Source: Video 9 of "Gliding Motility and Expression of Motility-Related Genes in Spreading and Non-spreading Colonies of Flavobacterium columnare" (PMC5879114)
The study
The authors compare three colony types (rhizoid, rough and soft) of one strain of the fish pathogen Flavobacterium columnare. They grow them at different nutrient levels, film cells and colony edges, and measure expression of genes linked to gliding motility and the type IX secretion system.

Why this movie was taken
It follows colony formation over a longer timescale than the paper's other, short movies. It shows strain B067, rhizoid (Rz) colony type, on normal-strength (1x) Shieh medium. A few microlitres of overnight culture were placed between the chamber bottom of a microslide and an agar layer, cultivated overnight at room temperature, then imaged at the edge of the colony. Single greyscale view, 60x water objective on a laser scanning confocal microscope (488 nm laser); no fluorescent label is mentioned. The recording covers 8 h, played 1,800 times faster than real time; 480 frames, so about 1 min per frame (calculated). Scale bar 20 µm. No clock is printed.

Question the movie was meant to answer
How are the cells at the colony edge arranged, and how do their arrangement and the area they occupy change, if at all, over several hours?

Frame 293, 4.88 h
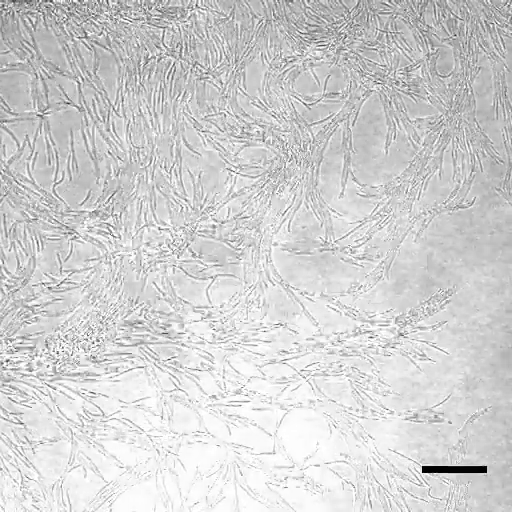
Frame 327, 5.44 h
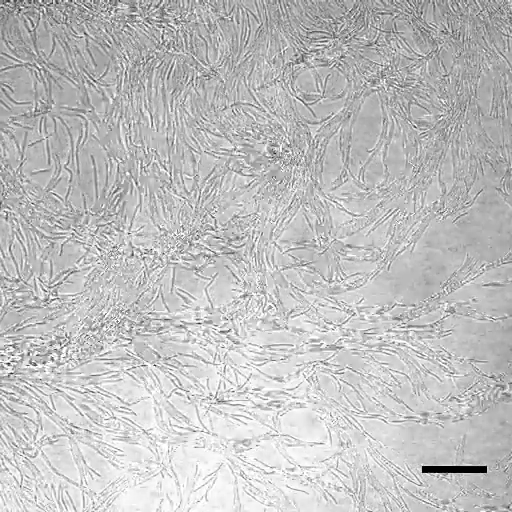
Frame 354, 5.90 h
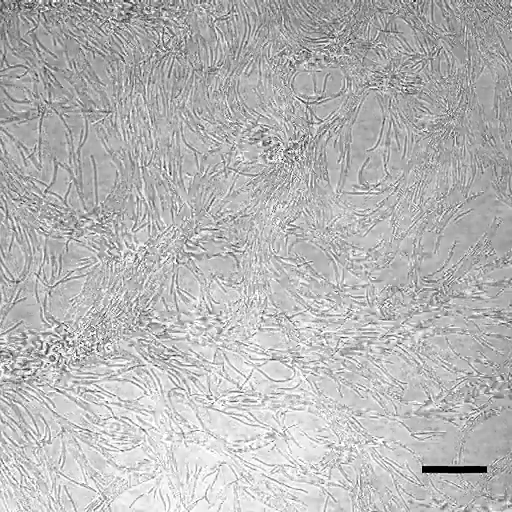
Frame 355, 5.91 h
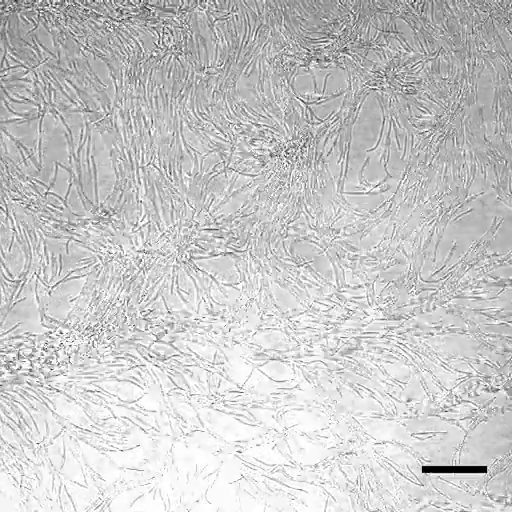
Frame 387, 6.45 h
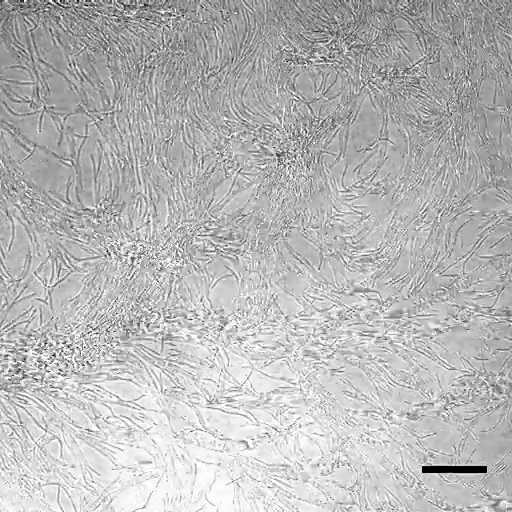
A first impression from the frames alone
Junctions resemble orientation defects of an active nematic that may start a second cell layer. Seen: aligned rods converge on junctions or radiate from them, whole rods are lost there in a dark speckled texture, and the left patch spreads along its feeding band while sparse pockets persist nearby. Established knowledge: in dense layers of gliding rods such as Myxococcus xanthus, certain orientation defects collect cells and start new layers, while others become holes. Inference: rhizoid F. columnare under agar may build thickness in the same way, with no special aggregation programme. Stacking itself is not measured here.

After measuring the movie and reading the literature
Crowded knots, some star-shaped, in gliding bacteria
In one film of a gliding fish-pathogen colony filling in, rods pointed inwards around three of four followed crowded spots (clearly at only one), while rods ran along the edge of both followed gaps; why the spots form, and whether cells pile into a second layer, was not tested.

The first reader proposed that dense knots in the filling colony are active-nematic defects that may start a second layer. Stacking cannot be tested here, nor can inflow: patches change too much in the minute between frames, although the matching method passes its control.

The knots themselves are real. All four followed patches gained speckled texture relative to the field after 5 hours, while an aligned band did not. The field does not drift, but exposure changes and saturation weaken frames 230-300. The left patch spreads along its band, yet is heavily streaked, so its orientation is unreliable.

Late in the movie rods point inwards around three of four patches more than at 95% of random places, but only the central one passes 99%. Its radial order rises steadily as it grows; the mid-left one falls at the same radius, and the upper one is lost on a wider ring. Both followed pockets have rods along their edges. Positive charge persists at the central and upper sites in small discs, but changes with radius and method. The idea that positive defects sit at junctions is thus supported in part.

Holes do not follow the rule well. Most outlined pockets have zero charge, one large late pocket is -1/2 as predicted, and the right pocket is +1/2. Both signs collect in dense texture, as synthetic speckle also gives. The plus/minus difference does not predict later crowding, although +1/2 alone does in two of four windows.

I lean weakly towards inheritance. At 2.7-3.7 hours bundles already meet near three of the four later knots, and loosely near the fourth. Against this, a clear star-shaped meeting on the right did not become a dense patch, and early texture predicts late texture poorly until about 5 hours. Junctions were judged by eye and not counted blind. Growth-driven tilting, as in Vibrio cholerae, and the Myxococcus defect rule both remain open.

The source paper describes microrhizoids as routes and the edge as a monolayer; the passages, Figures 1 and 3 and the supplement that I examined say nothing of knots or defects. Five sister movies show no confluent interior, so there is no repeat. What is left as new is modest: a description, from one film, of crowded and partly aster-like knots in a gliding fish pathogen.

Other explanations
1. Active-nematic rule as in Myxococcus: +1/2 collects, -1/2 empties (about 25%). For: +1/2 lie in high texture (p<0.05 in 17/18 overlapping tests); positive charge at central and upper; +1/2 in frames 351-375 and 376-400 lie where texture later rises (p=0.046, 0.011); one large late pocket is -1/2. Against: -1/2 also in above-average texture in most tests, plus/minus difference p<0.05 in only 5/18; plus/minus difference does not predict gain in any of 4 windows (p=0.17-0.61); right pocket +1/2, left zero. Few sites, so not excluded.
2. Growth-driven tilting with a radial rim, as in Vibrio cholerae under agarose (about 20%). For: central patch and radial order grow together, same kind of confinement. Against: only 1 of 4 patches shows this rise; growth and tilt not measured.
3. False defects from speckle (certain contributor): synthetic speckle made 3-6 of each sign inside and none outside. It explains enrichment of both signs, not a net charge on a well-ordered enclosing ring; but ring charge here changes with radius.
4. Imaging (about 10%): horizontal streaks, probably scan motion or compression, strong in the lower bands and left patch and present in the central patch at frame 480, can bias orientation. Drift is negligible.

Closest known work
Nearest, opened: PMC11754464 (passages), Myxococcus xanthus: +1/2 defects draw cells in and start layers, -1/2 favour holes (citing Copenhagen 2021, not opened). Same: gliding rods, positive charge at some crowded sites. Differs: layers and flow measured there; here most pockets have zero charge.
PMC8599862 (passages): Vibrio cholerae between glass and agarose makes a tilted core and radial rim, S=0.54±0.07 over cells; my ring values at three patches are 0.36-0.56. Differs: growth-driven, 3D imaging, no gliding streams.
PMC8481357 (keyword passages; abstract): F. johnsoniae makes spherical moving microcolonies under oil.
PMC7918930 (passages): F. johnsoniae colonies pile upwards, seen in sections.
PMC4094633 (passages): same F. columnare strain, organised cells between glass and agar by SEM, no dynamics.
Openings only: PMC11135144, PMC6180060, PMC10019763.
Left as new: only a description of crowded, partly aster-like knots in one F. columnare film; no new mechanism.

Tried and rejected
Flow: patch matching recovered an imposed 3 px shift (correlation 0.92-0.97), but real frames 1 min apart correlated only 0.23-0.43 in left, mid and central patches and peaked at zero shift; untestable, not absent. Raw +1/2 enrichment: rejected, both signs enriched and synthetic speckle makes both. Brightness as thickness: 0.95-0.97 at left, central, upper but 1.05 at mid, no consistent signal. Early defect sign as predictor: plus/minus difference never significant, although +1/2 alone is in 2 of 4 windows. Single-window defect lists: 33-41 defects, core coherence about 0.1 or less, unstable. The four patches were chosen from late texture, so ring and disc tests are not blind; the radial null was made for one radius and one window only.

